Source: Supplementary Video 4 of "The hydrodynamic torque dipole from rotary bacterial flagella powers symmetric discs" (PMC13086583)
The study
The authors 3D-print symmetric microdiscs ("pucks"), place them in suspensions of motile E. coli (strain MG1655, carrying a GFP plasmid) in a sealed glass capillary, and track how the discs move, to learn how bacteria act mechanically on objects around them.

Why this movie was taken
Other experiments follow single pucks; this one films six together in a bath of motile E. coli. Each puck has a radius of 10 µm (diameter 20 µm, usable as the scale; no scale bar is visible) and is about 6 µm thick. Four narrow radial chambers, open at the rim and closed near the centre, are part of the design; the single-puck chambers are 2 µm wide and high. A printed dot marks orientation. Pucks rest on the capillary floor. Single greyscale panel; the imaging mode and bacterial concentration for this movie are not stated, and it looks like transmitted light. Real time is 250 s, sped up; no clock is visible.

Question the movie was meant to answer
How do the position and orientation of each puck change over time in the bacterial bath, and how do the six compare?

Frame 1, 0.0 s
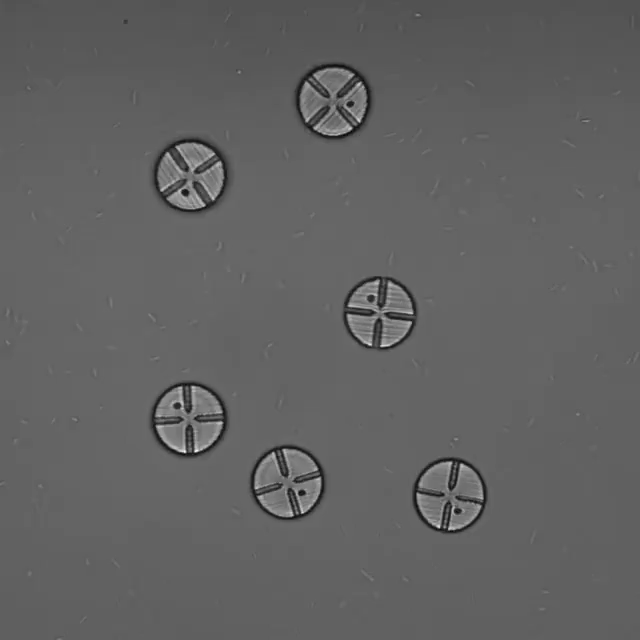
Motile E. coli form an active bath around six passive discs. Each cell is a rod about 1 µm wide and a few micrometres long, driven by rotary motors that spin a bundle of helical flagella one way while the body counter-rotates. From other work, a swimming cell pushes fluid away fore and aft, exerting no net force or torque on it overall, but its counter-rotating body and bundle make cells near a solid floor swim in circles of one handedness. A cell touching a puck can push it, and one that enters a radial chamber could press on the closed end. In this symmetric design such pushes should largely average out and point through the centre, so the experiment asks whether the bath only jostles the pucks or also turns them consistently.

At the start the bath is dilute, with thin rods scattered singly at many angles and no dense layer or swarm. The six pucks lie flat and separate; even the closest pair, lower left, has a gap of roughly 13 µm. Their dots point in different directions, so they share no initial orientation. The chambers are too dark and textured to tell whether cells occupy them, and one frame cannot show motion.

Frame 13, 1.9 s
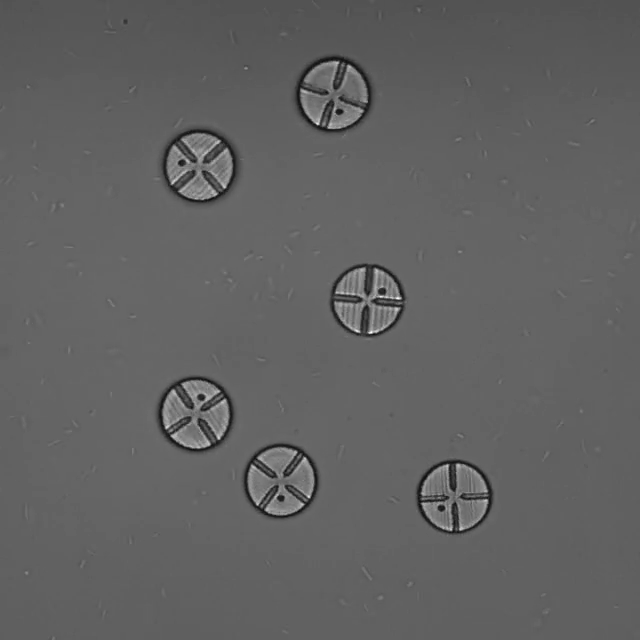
The bath now turns the pucks consistently as well as jostling them. All six rotate in the same sense, clockwise as displayed, by roughly 55–65° (top and two lower-left pucks), 75–80° (upper-left and lower-right) and 90° (central). Each dot advances progressively without reversing. The centres instead shift in different directions, about 1–5 µm, farthest for the central puck, so the pucks are not being carried around together by one rotating flow.

A symmetric disc has no handedness, so the shared direction probably comes from the chiral swimmers. The earlier idea that pushes should largely average out still fits chamber forces pointing through the centre, but not torques from the counter-rotating body and flagellar bundle. A cell in a chamber or beneath the puck could drag its surface oppositely at its two ends, adding a twist of fixed sign. No cells are resolved doing this. The scattered surrounding cells form no rim crowd, and differing numbers of engaged cells might explain the unequal turns.

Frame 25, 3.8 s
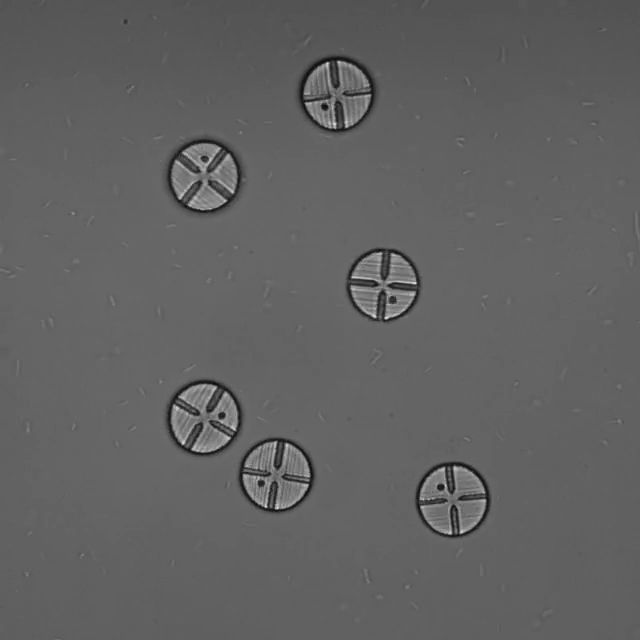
The bath keeps driving every puck with the same handedness and at nearly the same pace. Each dot again advances clockwise in small, steady steps, by about 60–65° (top and two lower-left pucks), 80–85° (upper-left and lower-right) and 90° (central). At this scale viscosity stops a disc almost at once when the torque ends, so the bacteria must be renewing the twist continually, which fits many small pushes better than rare collisions. The ranking has also held, so the differences probably belong to each puck, such as how many cells it holds or its drag against the floor.

Translation is less uniform, but no longer looks random: the central puck travels about 6 µm while its heading swings clockwise by some 85°, matching its spin, and the upper-left puck's heading likewise turns about 80°. That suggests a net push fixed to each puck, probably from unequally engaged cells. The top and lower-right pucks move only about 1 µm. The lower-left pair closes its gap from roughly 10 to 5–6 µm, yet neither turns noticeably slower or faster. Both members' headings also bend clockwise, so the approach needs no attraction. The swimmers stay sparse, with no rim crowd, so cells inside or beneath the pucks remain the likelier, unseen drivers.

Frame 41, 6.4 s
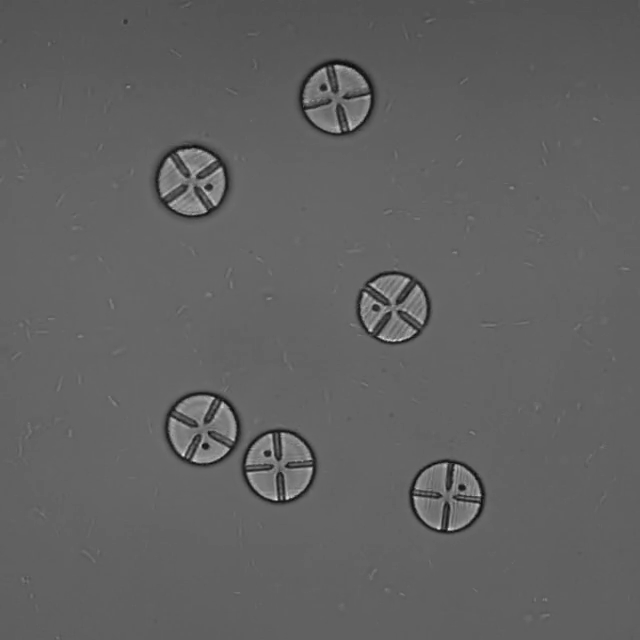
The bath keeps up its one-handed drive with no sign of tiring. The dots advance clockwise by about 80–90° (top and lower-left pair), 110° (upper-left and lower-right) and 130° (central). This interval is about a third longer than the last, so each puck has nearly held its own speed and rank. That favours a lasting property of each puck, such as how many cells it engages, over chance collisions.

The pushes now read clearly as fixed to each puck. The central puck travels farthest, ending 7 µm away, and its heading swings clockwise by about 130°, as far as the puck has spun. The headings of the pair's members turn about 95–100° while they spin 80–95°. Their gap narrows to about 3.5–4 µm, still without visibly slowing either puck, and the line joining them swings some 13° anticlockwise. Two discs simply stirring the fluid clockwise should sweep each other clockwise, so that picture finds no support. A constant push on each member, turning with its own spin, reproduces both the approach and the swing without any interaction between them. The top puck shifts only about 1 µm, so its pushes probably balance while the torques still add. Surrounding cells remain sparse.

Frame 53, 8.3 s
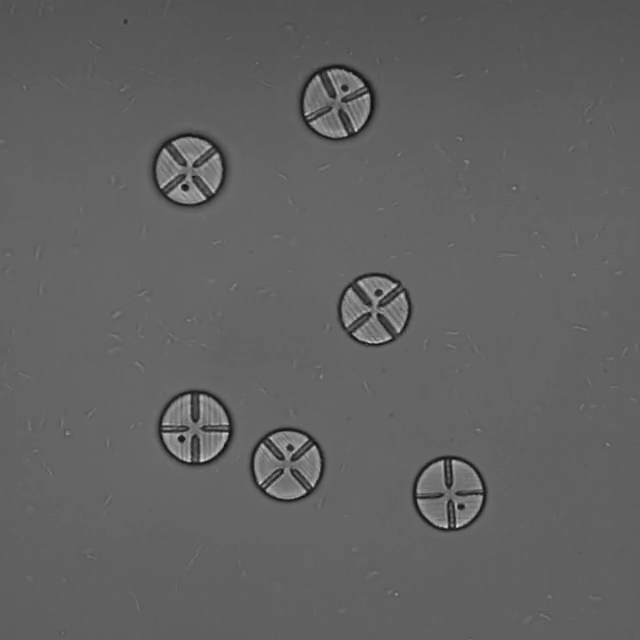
The bacteria keep turning all six pucks clockwise, but not at fixed relative speeds. The top puck turns about 80°, a rise from 34–35 to about 42°/s that brings it level with the upper-left and lower-right ones (80–85°), while the pair's right member slows slightly, turning about 53° against 63° for the left. The central puck still leads at just over 100°. The lasting ranking I inferred earlier is therefore only partial: the torque or the floor drag on a puck can change, perhaps as cells enter, leave or reorient.

The central puck drifts a further 5 µm while its heading swings clockwise by about 100°, keeping pace with its spin, and it has now come back to within about 2 µm of its starting place after one turn. The upper-left puck also closes its first loop, about 5 µm across. Both fit a net push fixed to the puck, probably from unequally occupied chambers, although the cells remain unseen.

The lower-left pair widens its gap to about 8 µm as each member's push turns round with its spin, so its approach was not attraction. The visible swimmers remain sparse.

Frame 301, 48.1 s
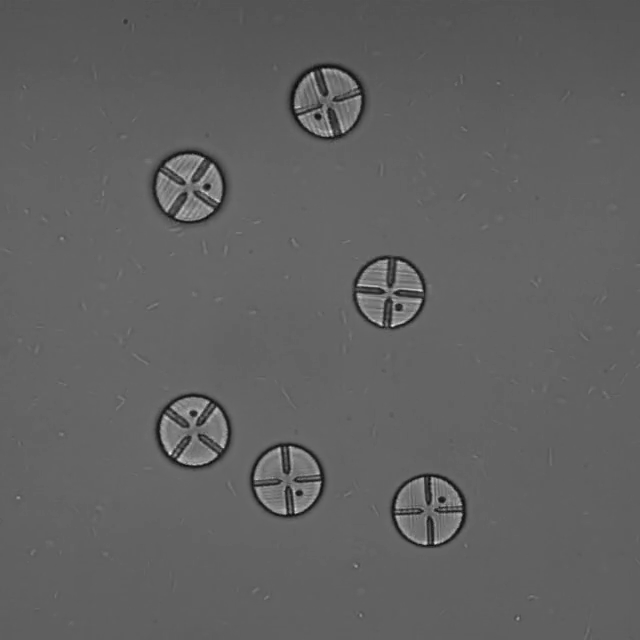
The bacteria still turn every puck clockwise after 48 s, so the drive has not run down. Recent rates are about 49°/s for the central puck, 40–44°/s for the top, upper-left and lower-right ones, and 22 and 27°/s for the left and right of the lower-left pair. The top puck has kept its gain, while the pair now spins slower than at the start.

The circling also persists. The central puck traces a closed clockwise loop about 8 µm across, returning close to its starting place just as it completes one turn. The upper-left puck makes a loop of about 6 µm, and both members of the pair follow clockwise arcs that turn with their spin. This strongly supports a net push fixed to each puck, probably from unequally filled chambers. The top puck spins yet barely moves, so its pushes probably balance while the torques still add.

Circling also brings the pair almost rim to rim at 38–39 s, with less than 1 µm between them, and then carries them about 11 µm apart. Neither visibly slows at the near-contact: the left holds about 24°/s and the right about 28°/s. Close proximity therefore need not load the spin, and the left member's slowest spell, about 20°/s near 46 s, comes only after they have separated.

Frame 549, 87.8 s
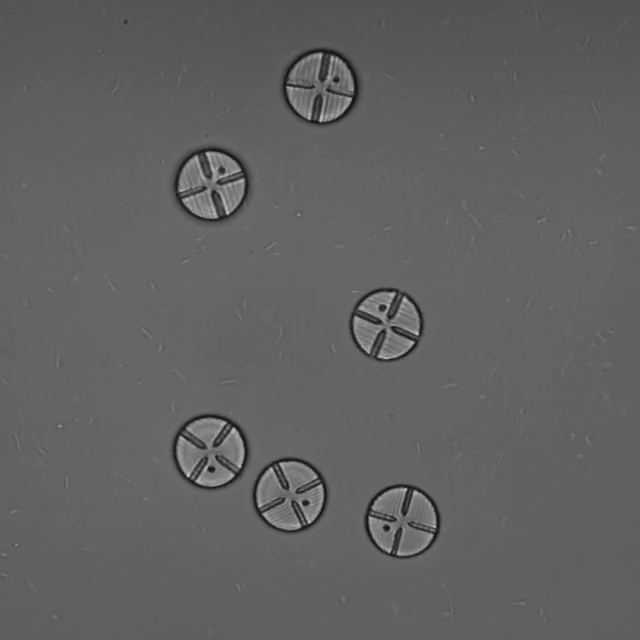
The bacterial drive remains strong at 88 s, so the motors turning the pucks still have proton motive force, known from other work to power them. All six pucks spin clockwise, now at about 51°/s (central), 45°/s (top), 38°/s (upper-left), 34°/s (lower-right), and 33 and 26°/s (lower-left pair). The pair's left member has recovered roughly its starting speed, so its slowing was reversible, probably because engaged cells or floor drag fluctuate. The lower-right puck has instead dropped from about 43°/s while its net push has grown, so it swings through a wider path of about 5 µm. More drag would slow both, so a change in how its unseen cells are arranged is likelier.

Circling also persists. The central puck again closes a clockwise loop, 7–8 µm wide, in roughly one turn, and the pair's left member completes a similar one. The pair's gap therefore opens to about 11 µm, then closes to 5 µm. Because spin keeps redirecting each push, pucks stay local: all lie within about 10 µm of their positions 40 s ago. The top puck still spins almost in place, though it has shifted about 5 µm, so its balance of pushes is probably imperfect or was briefly disturbed. The engaged cells remain unresolved.

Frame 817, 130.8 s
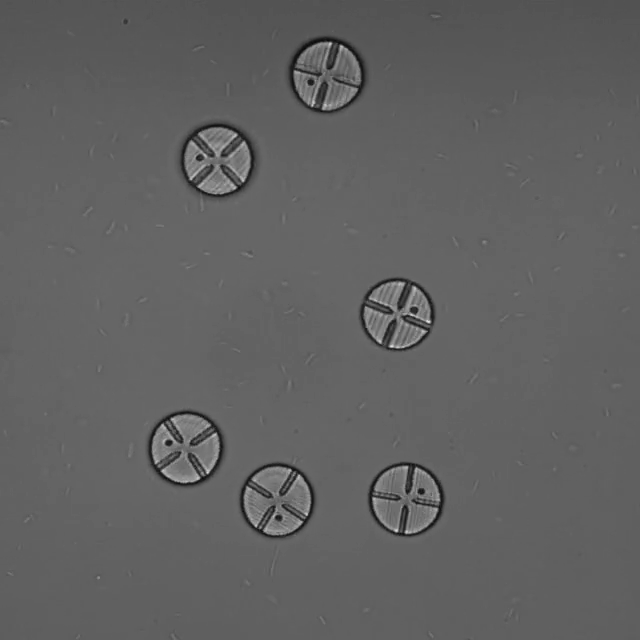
The bacteria still spin all six pucks clockwise at 131 s, so neither fuel nor oxygen seems to be limiting their motors in the sealed capillary. The ranking is unchanged from 88 s: about 55°/s (central), 47°/s (top), 41°/s (upper-left), 37°/s (lower-right), and 31 and 27°/s (lower-left pair). The four faster pucks have gained 2–4°/s and the pair is nearly unchanged. In between, though, the pair's left member spent about 98–114 s at only 20–22°/s before returning to 32–33°/s, while the others kept their pace, so its drive changed locally and reversibly.

The net push seems less constant than the torque. The central puck again closes a clockwise loop in about one turn, but since about 100 s its loops are only 5–6 µm wide rather than 7–8 µm, although its spin is slightly higher. A change in floor drag alone would probably alter both. More likely the unseen cells now oppose each other better across the disc, cancelling force while their torques still add. The top puck, spinning nearly in place, remains the clearest such case.

The pair's left member arcs clockwise too, taking their gap from 11 to 6 and back to 9 µm. All six pucks lie within about 7 µm of their 88 s positions.

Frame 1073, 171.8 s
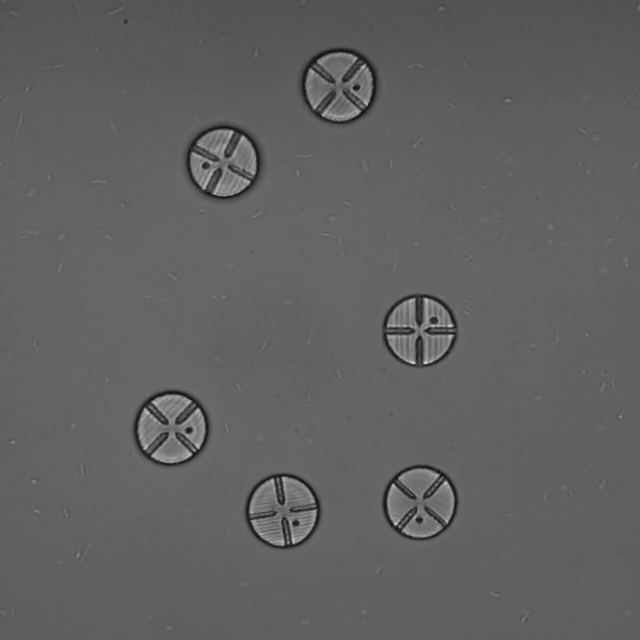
The bacteria still turn all six pucks clockwise at 172 s, but one puck nearly stalled on the way. From about 135 to 139 s the pair's left member slowed from 30 to about 7°/s, then sprang back to 25°/s within some 2 s. Its net push also halved, its neighbour was 12–16 µm away, and no cell or debris is seen holding its rim. A brief snag on the floor or a temporary loss of driving cells could do this; the abrupt recovery shows that the drive was not permanently lost.

The ranking has also changed. The top puck has sped up to about 54°/s and overtaken the central one (50–51°/s). The others turn at about 44°/s (upper-left), 38°/s (lower-right) and 24–25°/s (both of the pair). The top puck now follows a small arc about 3 µm across: its push has roughly doubled while its spin rose by a fifth. Lower drag would scale both alike, so a change in its engaged cells, perhaps an extra one, is likelier; none is resolved.

Torque and net force also differ within the pair. At equal spin, the left member sweeps a clockwise arc spanning about 7 µm while the right barely moves, so its pushes probably cancel. Their gap has lately been 15–22 µm, yet neither has sped up, so close proximity was probably not what kept them slow. The central loop has recovered to 6–7 µm.

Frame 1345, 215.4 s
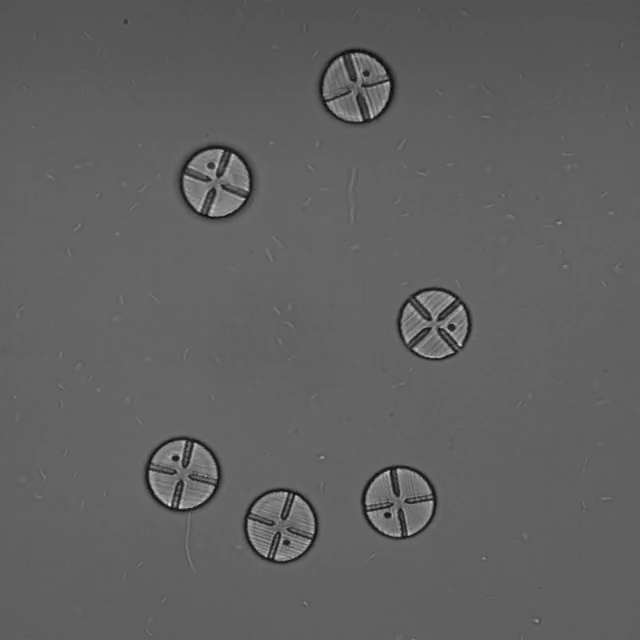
The bacteria still turn all six pucks clockwise at 215 s, and the slowing is local: the central (about 55°/s), upper-left (42°/s) and pair's right puck (23–24°/s) hold pace, while the top falls from 54 to 42°/s, lower-right from 38 to 32°/s and the pair's left from 24 to about 15°/s. Failing motors in the whole bath would slow all six. None of the three slowed pucks is pushed along more weakly than before, whereas floor drag should slow travel and spin alike. Changed or rearranged engaged cells are therefore likelier than drag alone.

The left member best tests the body-fixed push. It bends clockwise by about 130° while turning 124°, and its slower spin gives a wider arc, with about 10 µm net displacement. Less redirection lets the unchanged push carry it farther, and it now lies 13 µm from its 172 s position. The central loop shrinks again, to about 4 µm.

Two unusually long cells, about 16 µm, probably undivided filaments, also swim through. One passes the lower-right puck at roughly 18 µm/s without clearly altering its spin; the other's tip has just reached the left member's rim, too late to explain its slowing, which began at about 201 s.

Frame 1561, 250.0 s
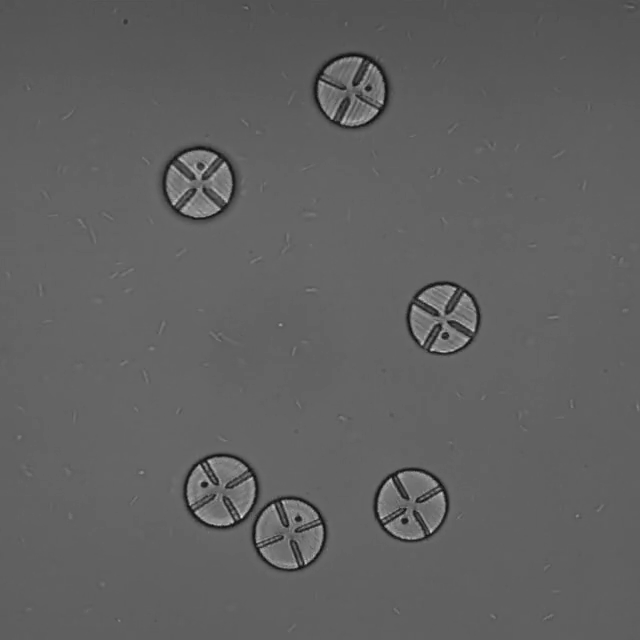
The bacteria still turn all six pucks clockwise at 250 s: about 53–55°/s (top), 51°/s (central), 42°/s (upper-left), 34°/s (lower-right), and 28–30 and 5–7°/s (right and left of the pair). The top peaked near 60°/s on the way. The left member first recovers to about 25°/s, over the same seconds that the long cell slides along its rim and swims off (215–218 s). The faster spin outlasts that visit by nearly 20 s, so the filament cannot be what sustains it. At about 237 s the left slows again within 1–2 s to 11–14°/s, probably from losing engaged cells or meeting more floor drag.

The pair then lies almost rim to rim for about 4 s (244–248 s). The slowing began earlier, with the neighbour still 9–10 µm away, so contact did not start it. Two discs spinning alike rub oppositely where they touch, and the left does dip to about 4°/s, then returns to 8°/s as they part, so rubbing may add a load. The right member holds about 25°/s, swings away and reaches 33–35°/s, so neither lasting adhesion nor attraction holds them.

The central and upper-left pucks complete clockwise loops about 6–7 and 5 µm wide, again supporting body-fixed pushes. Across the movie, chiral swimmers sustain one shared handedness, while each puck's probable set of unseen cells gives its own fluctuating spin and orbit.

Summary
Motile *E. coli* work as chiral motors: flagella spin one way, the body the other. The cells drive six passive pucks on the capillary floor, turning all of them clockwise as displayed throughout 0–250 s, without one sustained reversal. Viscosity would stop a puck almost at once, so cells must renew the torque continually. The visible bath stays sparse, without rim crowds. In the study's companion movies, a puck without chambers turns clockwise at only about 0.4°/s as cells hit its rim, while one holding a bacterium in each of four chambers turns clockwise at about 10°/s. Cells in the chambers are therefore the likeliest drivers here, though none is resolved.

Spin is mostly 25–55°/s. The six-puck average hardly changes (39 to 38°/s between the first and last 50 s), so there is no bath-wide decline. Pucks also orbit: the central one closes clockwise loops about 4–8 µm wide, once per turn, and the upper-left one loops about 5–6 µm wide. A net push fixed to the puck explains this. The lower-left pair comes almost rim to rim three times (38–39, 52–53 and 244–248 s) and parts each time.

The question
Orientation advances clockwise in all six pucks, by about 36 turns (central), 32 (top), 29 (upper-left), 26 (lower-right), 19 (right of pair) and 18 (left of pair). Position circles locally and drifts: from first to last frame, centres shift about 3 µm (upper-left), 6 (top), 11 (lower-right), 14 (right of pair), 18 (central) and 22 (left of pair). The direction of travel turns with the spin: the central puck's heading makes 35.4 turns to its 35.6 turns of spin, and the upper-left one's 29.4 to 29.5. The match is looser for the top puck, which moves least steadily. Over time the top speeds up (40 to 51°/s), the lower-right slows (43 to 30°/s), and the left of the pair varies most.

The movie answers the question clearly for handedness, loops and comparison of spin. It does not show which cells cause the differences.

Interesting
1. Achiral discs turn with one handedness. Counter-rotation of body and flagella probably supplies the torque; I am confident of the rotation, moderately of the cause. The six spin about 2–5 times faster than the companion puck with four cells, so they may hold more cells or rest on a different drag. Image GFP in these chambers to count cells, and try non-motile cells and cells whose motors turn only the opposite way, which might reverse the spin.

2. Force and torque vary separately. The top puck spins almost in place at 48 s, and the central puck's push falls by a third from about 100 s while its spin rises slightly. Opposed cells may cancel pushes while torques add. Moderately sure. Count cells per chamber and relate the number to spin, and the asymmetry to loop size.

3. One puck slows alone, in episodes. The left member drops to 20–22°/s (98–114 s), about 7 (135–139 s), 15 (202–214 s) and 4–11 (from 237 s), recovering to 24–33°/s after each of the first three. Contact with its neighbour did not start them: the gap was several micrometres or more, and the near-contact at 38–39 s left both speeds unchanged. In the 202–214 s episode its push held, against simple drag; at 135–139 s push and spin both fell, so a snag on the floor or lost cells could each explain it. Fluorescence tracking could catch cells leaving, and lifting the puck off the floor would test drag.

